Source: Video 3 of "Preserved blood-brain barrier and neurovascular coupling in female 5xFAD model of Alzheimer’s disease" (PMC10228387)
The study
The authors use two-photon microscopy in anaesthetised adult mice to examine the blood-brain barrier and blood-flow responses of individual vessels in the barrel cortex, comparing female 5xFAD mice (an amyloid-beta model of Alzheimer's disease) with wild-type littermates.

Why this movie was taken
It belongs to the assay for how blood-borne albumin is handled at the vessel wall (adsorptive-mediated transcytosis). Bovine serum albumin tagged with Alexa Fluor 488 (BSA-Alexa488) was injected into the bloodstream and cortex was imaged through a cranial window. Single greyscale panel; the signal is BSA-Alexa488, which labels the plasma inside vessels; brain tissue autofluorescence may also contribute. Each frame is a projection of a Z-stack; the methods give stacks of 250 × 250 × 150 µm with 2.5 µm steps. Five frames; the printed clock, relative to injection, runs from 0.0 to 2.0 h. Scale bar 50 µm. The genotype of this mouse, and which vessels are arterioles or venules, are not stated.

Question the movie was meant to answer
How is labelled albumin distributed in and around the brain vessels over two hours after injection, and does this change?

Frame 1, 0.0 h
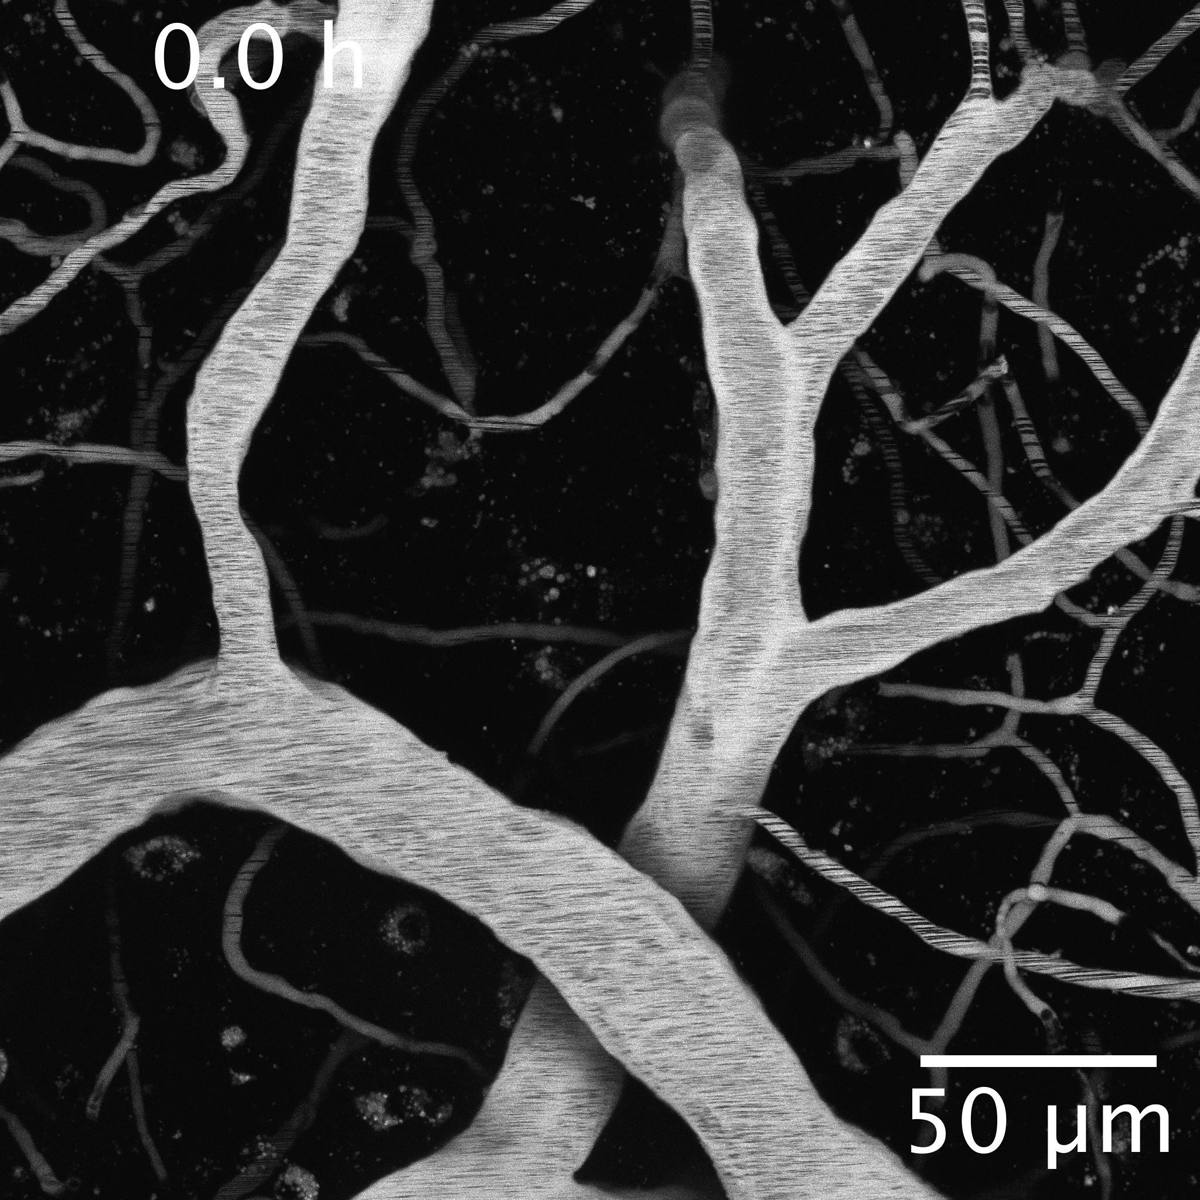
The blood vessels of the barrel cortex form a continuous tube network, in which broad surface vessels with side branches connect with fine capillaries in the tissue. Endothelial cells line every tube, sealed to one another by tight junctions and backed by basement membrane, mural cells and astrocyte endfeet. From other work, brain endothelium lets little albumin through: the junctions block the path between cells, and few vesicles form. Albumin can still adsorb to the charged, sugar-coated luminal surface, be engulfed in vesicles, and be either degraded in lysosomes or carried across. The experiment asks where the albumin goes over two hours: staying in plasma, collecting in or on the wall, or entering the tissue.

At the start, albumin is in the plasma. BSA-Alexa488 fills large vessels and capillaries, and the dark streaks and slanted bands are red cells, which exclude the tracer and move during the scan, so blood is flowing. In the forked vessel a bright, cell-poor seam runs from each fork along the inside of the trunk, as expected where two streams join with their wall layers of plasma still unmixed; this vessel is therefore probably a venule collecting blood. The broad vessel that crosses over it has no such seam and may be an arteriole. Vessel edges are sharp, with no halo outside and no distinct puncta along the walls, so the barrier shows no gross leak. Faint granules around dark, nucleus-like centres mark scattered cells outside the vessels. They are probably autofluorescent lysosomal material, since tracer-free brain in this study also shows punctate autofluorescence, but very early albumin uptake is possible.

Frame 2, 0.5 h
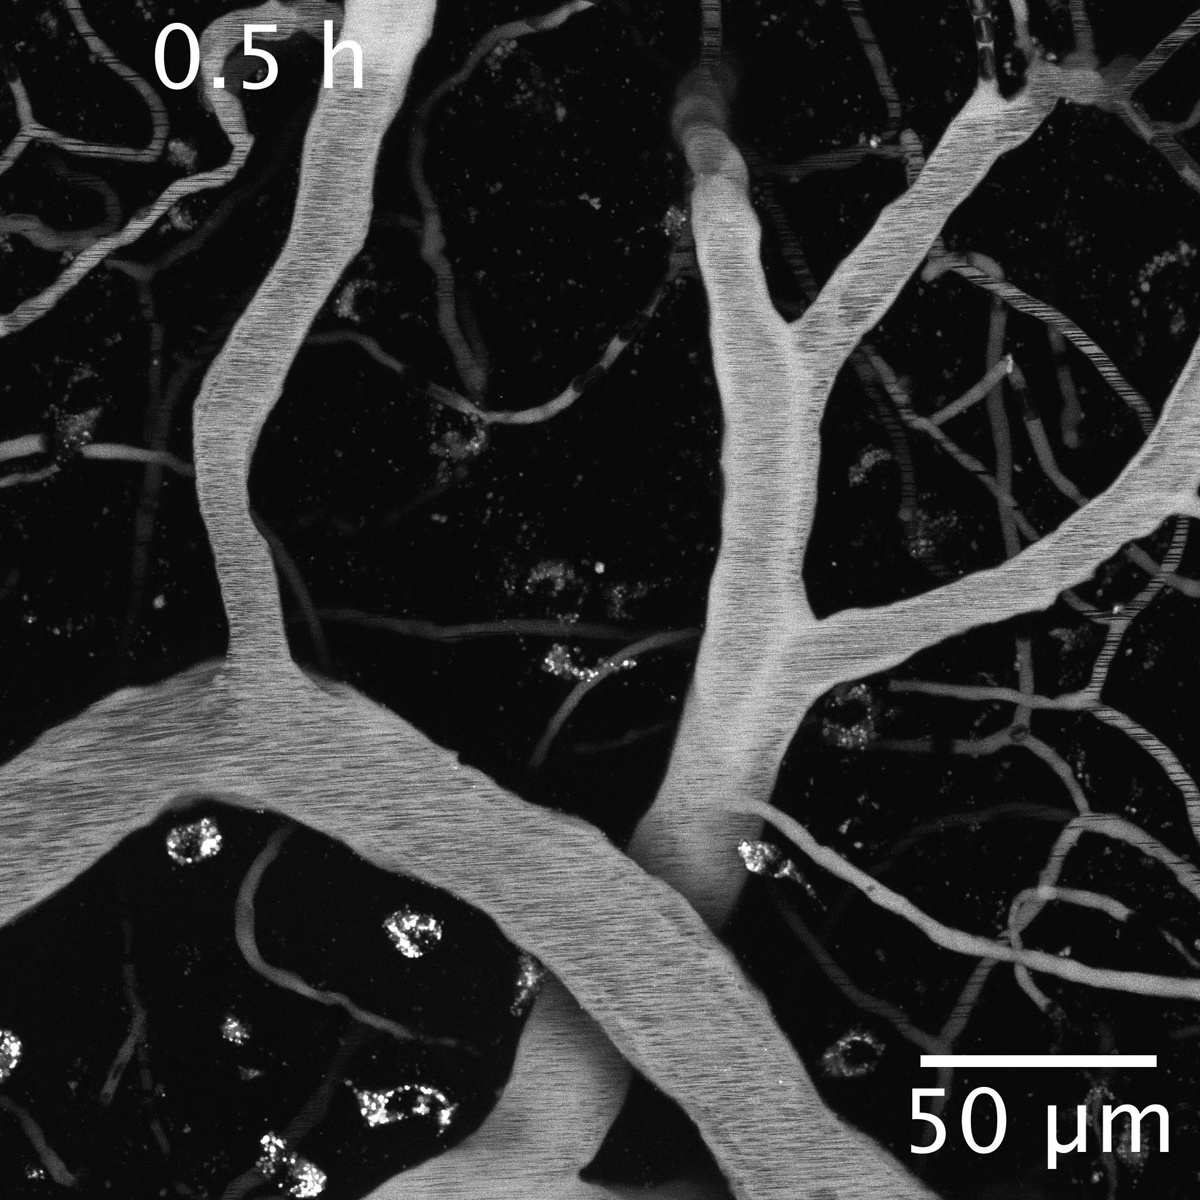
Cells outside the lumen are taking up labelled albumin and concentrating it in vesicles. Over this half hour, scattered cells, most strikingly those beside the large surface vessels, fill with brilliant puncta packed around dark, unlabelled nuclei, as expected for endosomes and lysosomes. Many sit where faint granules were at time zero; autofluorescence may explain that starting signal, but hardly this rise. Their position and avid uptake suggest perivascular or meningeal macrophages. In earlier work with the same tracer, the albumin-loaded cells carried macrophage markers and were neither microglia nor astrocytes (PMC6877292), though nothing here identifies them.

Their albumin must have left the blood, but the route is unseen. It could be transcytosis or leakage from meningeal or surgically disturbed vessels. A few tiny puncta now mark the large vessel's wall, possibly endothelial vesicles. Plasma signal is 10–20% lower in the large surface vessels, probably from clearance, yet vessel edges stay sharp and no diffuse haze spreads, arguing against a gross barrier leak.

Red-cell traffic changes in some small vessels. A small vessel beside the forked vessel's trunk loses its red-cell bands and carries smooth plasma. The thin capillary between the large vessels now holds compact dark gaps instead of slanted streaks, as if its blood cells are moving very slowly or have stopped.

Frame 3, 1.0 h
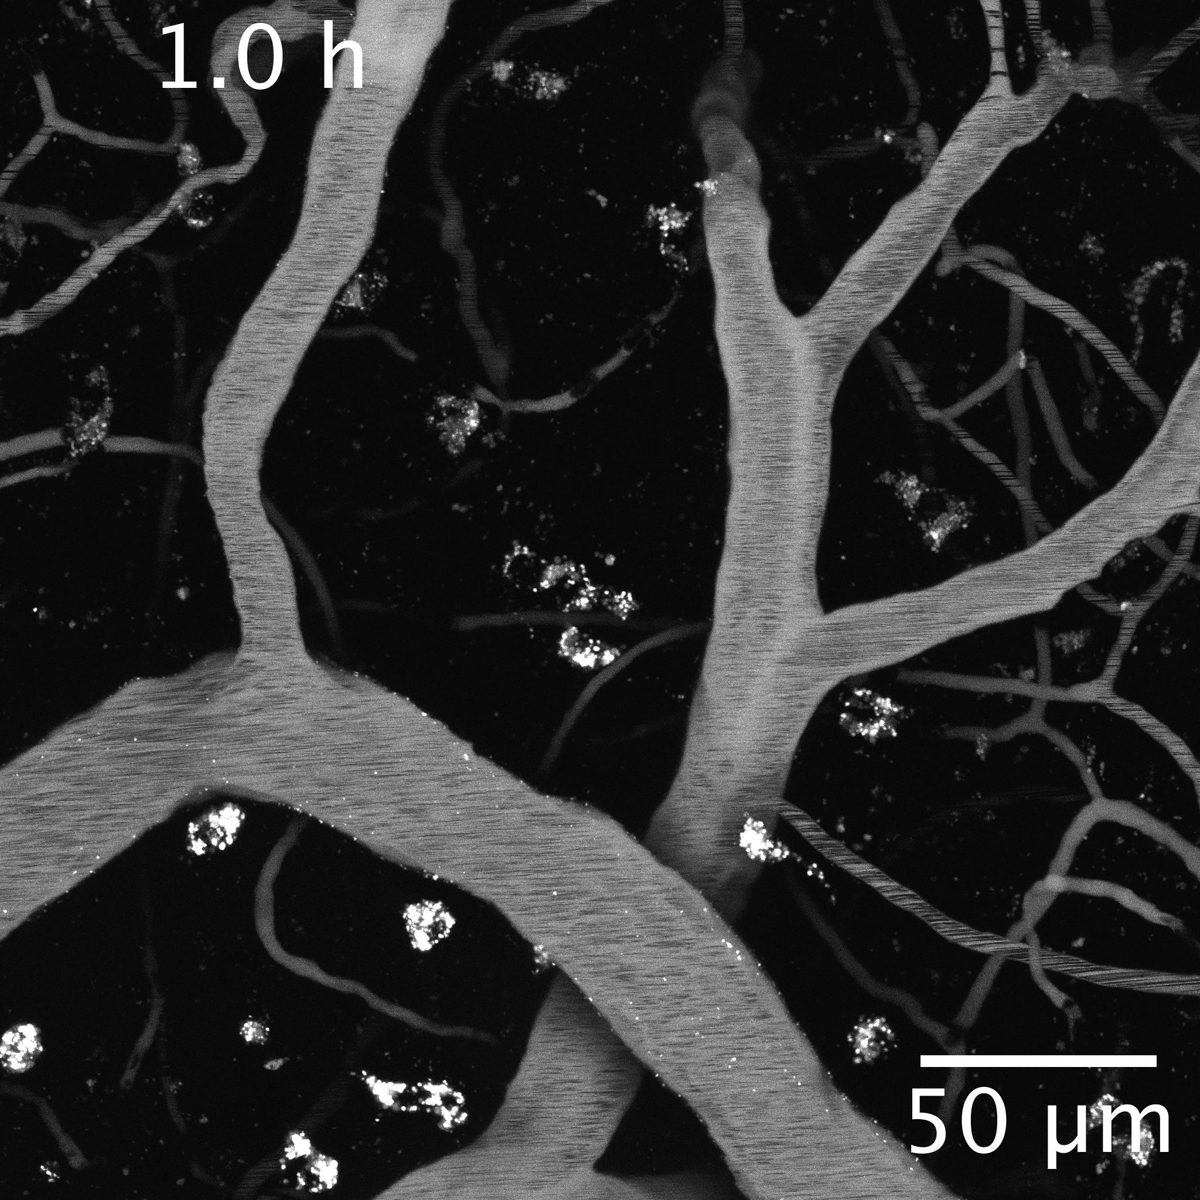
Endothelial cells now appear to be gathering albumin into vesicles. Bright puncta, few at 0.5 h, stud the wall of the broad surface vessel along its edges and across its face. They stay point-like amid streaming blood, so they are probably held in or on the wall; endocytic vesicles fit best, though surface clusters or thin perivascular cells remain possible. The neighbouring forked vessel shows far fewer, hinting at differences between vessels. Puncta show accumulation, not completed transcytosis: this albumin could be recycled, degraded or carried across.

The scavenger-like cells keep loading. Their puncta brighten, and cells that were faint between the large vessels are now strongly filled, as expected if uptake outpaces degradation. Plasma signal falls further, so more tracer in blood cannot explain either rise. Dimmer plasma does unmask faint puncta on the vessel face, but puncta also appear at the very rim of the lumen, where plasma hides little. Tissue between cells stays dark, still arguing against gross leak.

The small vessel beside the forked trunk, smooth at 0.5 h, shows red-cell bands again, so its red-cell traffic has resumed while its wall remained sharp. The thin capillary between the large vessels still holds dark gaps, and its middle stretch no longer shows plasma, so flow there is probably still disturbed.

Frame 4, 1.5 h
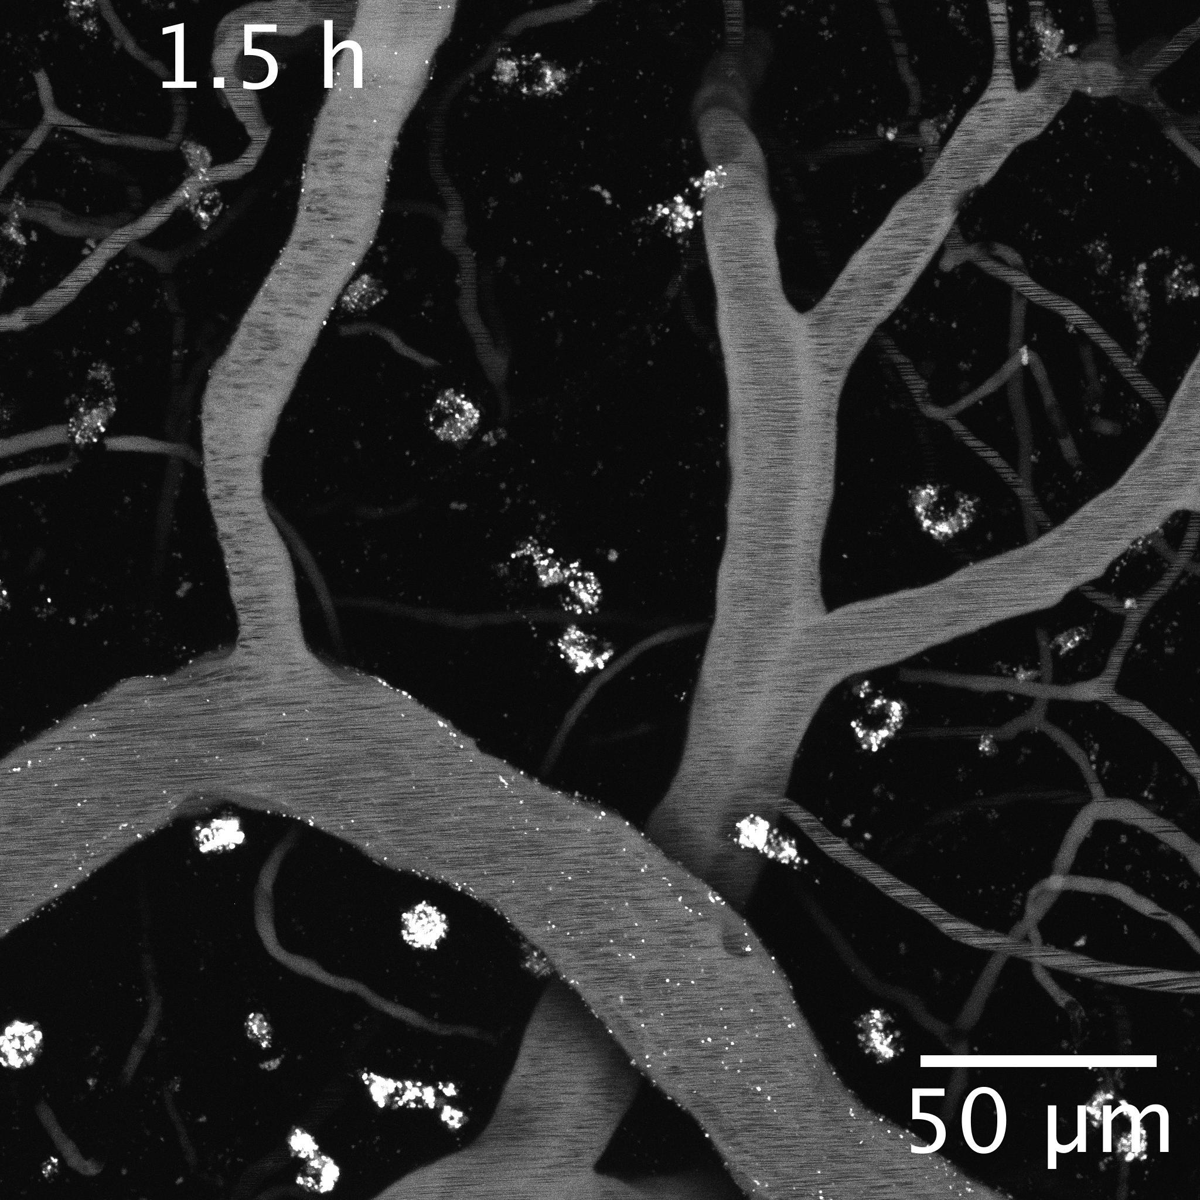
Endothelial cells of the broad surface vessel keep collecting albumin, faster than they clear it. Puncta now crowd its edges and face, roughly twice as many as at 1.0 h, and they also dot the wall of the branch joining it, while the neighbouring forked vessel stays almost bare. Both carry the same plasma, so uptake or retention probably differs with vessel type or segment. Plasma signal falls again, so the puncta reflect concentration at the wall. Release into tissue remains unproven: no haze surrounds the vessel.

The broad vessel and its branch also begin to widen. The broad vessel's lumen, steady near 29 µm through 1.0 h, is now about 32 µm, while the forked vessel changes less. Relaxing smooth muscle would do this, which fits an arteriole; drifting anaesthesia or blood carbon dioxide could be the cause, and a shift in imaged depth may contribute.

The scavenger-like cells stay heavily loaded, and several change outline, becoming more compact or ring-shaped around a dark nucleus. They may be remodelling, though small shifts in imaged depth could contribute.

Against the broad vessel's wall, a dark body about 6 µm across with a bright punctum over it now excludes plasma, possibly an adherent leukocyte. The thin capillary between the large vessels has lost its arm toward the forked vessel, while its stretch beside the branch is still filled with plasma; lost perfusion, packed blood cells or a depth shift could explain this.

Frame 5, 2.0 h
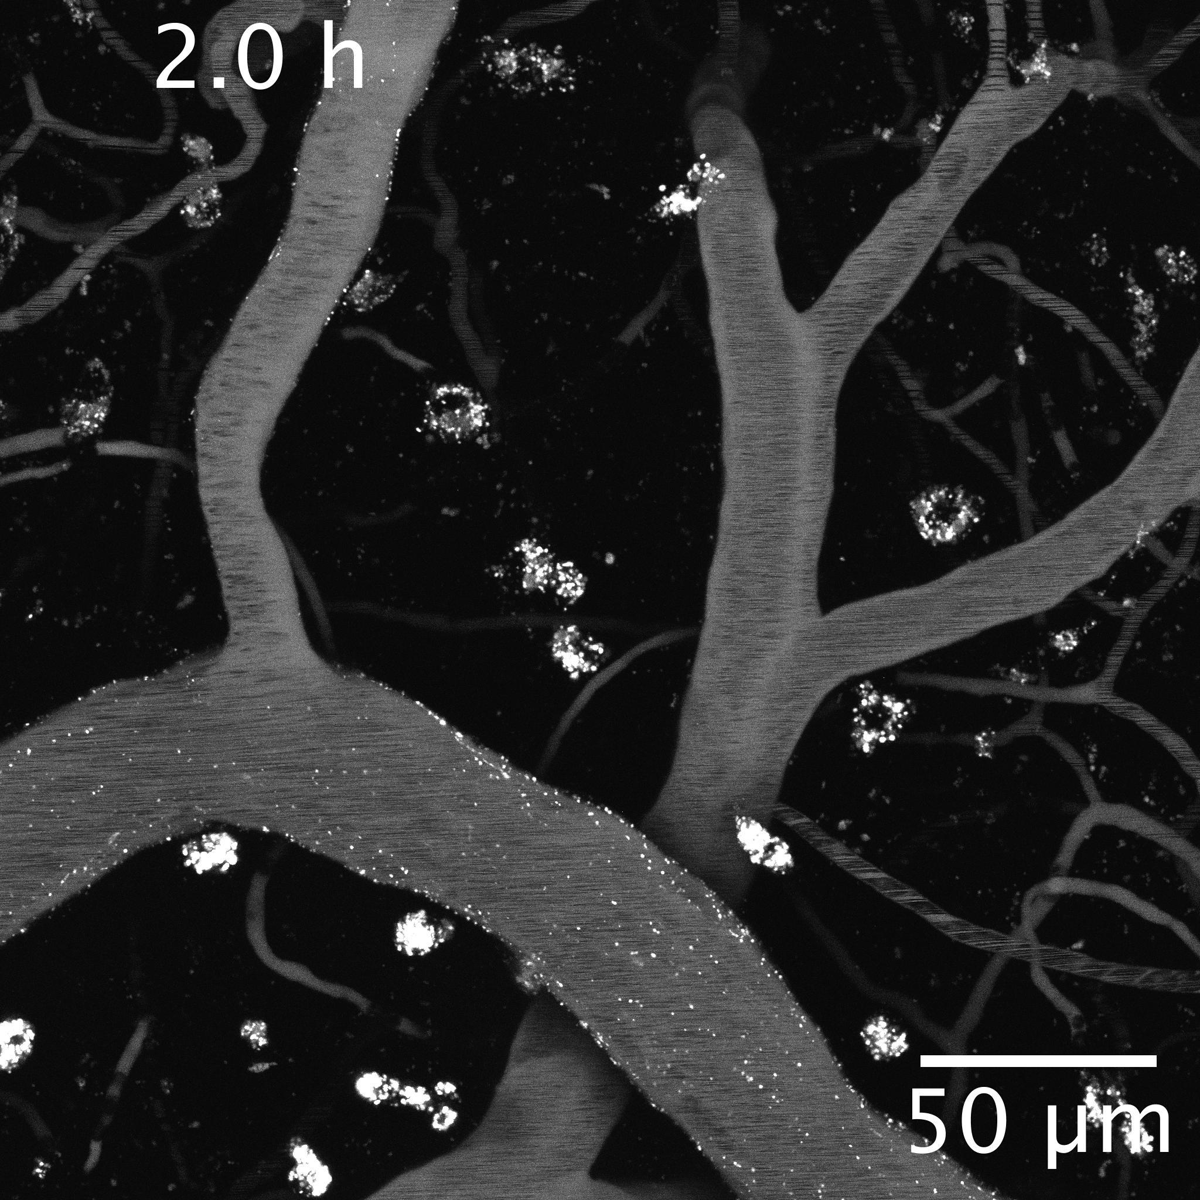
Endothelial cells of the broad vessel are still gathering albumin at two hours, with no sign of a plateau. Puncta on its wall are more numerous and brighter, with a dense row along one edge, and more now line its branch. The forked vessel remains nearly bare although it carries the same plasma, which strengthens the case for segment-specific uptake or retention. Plasma signal slips again, to about half its starting level, so albumin is probably being trapped in endosomes or lysosomes faster than it is degraded or released. Tissue beside the vessel stays dark, so bulk leakage remains unlikely, but small amounts of transcytosis could go undetected.

The broad vessel and its branch keep dilating: the broad lumen is now about 37 µm, a quarter wider than at the start, and every measured stretch of the branch has widened at least as much. The forked vessel widens less on average, and one of its arms hardly at all. Smooth muscle is probably relaxing along the broad vessel's tree, so it is more likely an arteriole. Its barrier to bulk albumin leakage appears to hold while the wall stretches.

The scavenger-like cells remain packed with vesicles. Some again change outline, one closing into a ring around its nucleus, so they probably rearrange their contents or shape.

The dark body on the broad vessel's wall is gone, as expected if a leukocyte detached or crawled away. In the thin capillary between the large vessels, plasma returns to the end nearest the forked vessel while the middle stays dark, which fits intermittent perfusion or a depth shift better than permanent loss.

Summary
Brain endothelium keeps most albumin in the blood, yet it can take some up in vesicles. At 0.0 h, BSA-Alexa488 filled the plasma of surface vessels and capillaries, whose walls looked smooth. By 0.5 h, scattered cells outside the lumen had packed tracer into puncta around dark nuclei, and they loaded further through 1.0 h and stayed full to 2.0 h. They are probably perivascular or meningeal macrophages, the cells that took up this tracer in earlier work (PMC6877292). The wall of one broad surface vessel gained a few puncta at 0.5 h, clearly more at 1.0 h, and many at 1.5–2.0 h, with later spread to its branch. These puncta are probably endosomes and lysosomes in endothelium. A neighbouring forked vessel, probably a venule, stayed almost bare. Plasma signal fell by about half, consistent with tracer clearance, so the puncta reflect local concentration. Dimmer plasma makes faint puncta easier to see, but it hardly explains the rise at the very rim of the broad vessel, which the forked vessel lacked. From 1.0 h the broad vessel and its branch also dilated, the broad lumen going from about 29 to 37 µm. No haze spread into tissue.

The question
Albumin distribution changes: it starts in plasma and increasingly appears as puncta in or on one vessel's wall and inside cells outside the lumen. The movie answers this clearly for distribution and only partly for mechanism. Frames 0.0 and 0.5 h show the cells loading; 1.0, 1.5 and 2.0 h show wall puncta accumulating, unevenly between vessels. Dark tissue in every frame argues against gross leakage. The frames do not show vesicles crossing endothelium, nor the route by which albumin reached the scavenger-like cells, and a projection cannot place puncta on the inner or outer side of the wall. Close-up recordings from the same study do show such puncta moving within an arteriole's wall, outside the lumen. With one mouse of unstated genotype, no disease effect can be judged.

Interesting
1. The broad vessel gathers puncta while the forked vessel stays nearly bare. The forked vessel has cell-poor plasma seams below each fork, as in merging streams, so it is probably a venule; the broad vessel crosses over it and dilates more, so it is probably an arteriole. Endothelial uptake or degradation may differ between the two. In mice lacking apolipoprotein M, extra uptake appeared in arterioles but not venules (PMC6877292), though that study found no such difference in wild-type mice. I am confident of the contrast, less of vessel types, and not of the cause. Confirm flow direction and smooth muscle, then count puncta across many vessels.

2. The broad vessel and its branch widen by a quarter or more after 1.0 h, while the forked vessel widens less. Wall puncta were already rising before this, so dilation did not start the uptake, but stretch could add to it. The widening is clear; anaesthesia or blood carbon dioxide is a guess at its cause, and depth shifts may contribute. Monitor blood gases and compare uptake with vessel tone held steady.

3. Scavenger-like cells load before most wall puncta appear, so their albumin may arrive by another route, such as meningeal or window-related leakage. The order is clear; the route is a guess. Image more often, with macrophage and endothelial reporters, and compare a thinned-skull window.

4. A thin capillary between the large vessels shows compact dark gaps at 0.5–1.0 h; its arm toward the forked vessel is lost at 1.5 h and only its far end returns at 2.0 h, while its stretch beside the branch stays filled. Together with the transient dark body on the broad vessel's wall at 1.5 h, this could mean blood cells are stalling or adhering. Confidence is low, because depth shifts could contribute. Label leukocytes and record continuous line scans.

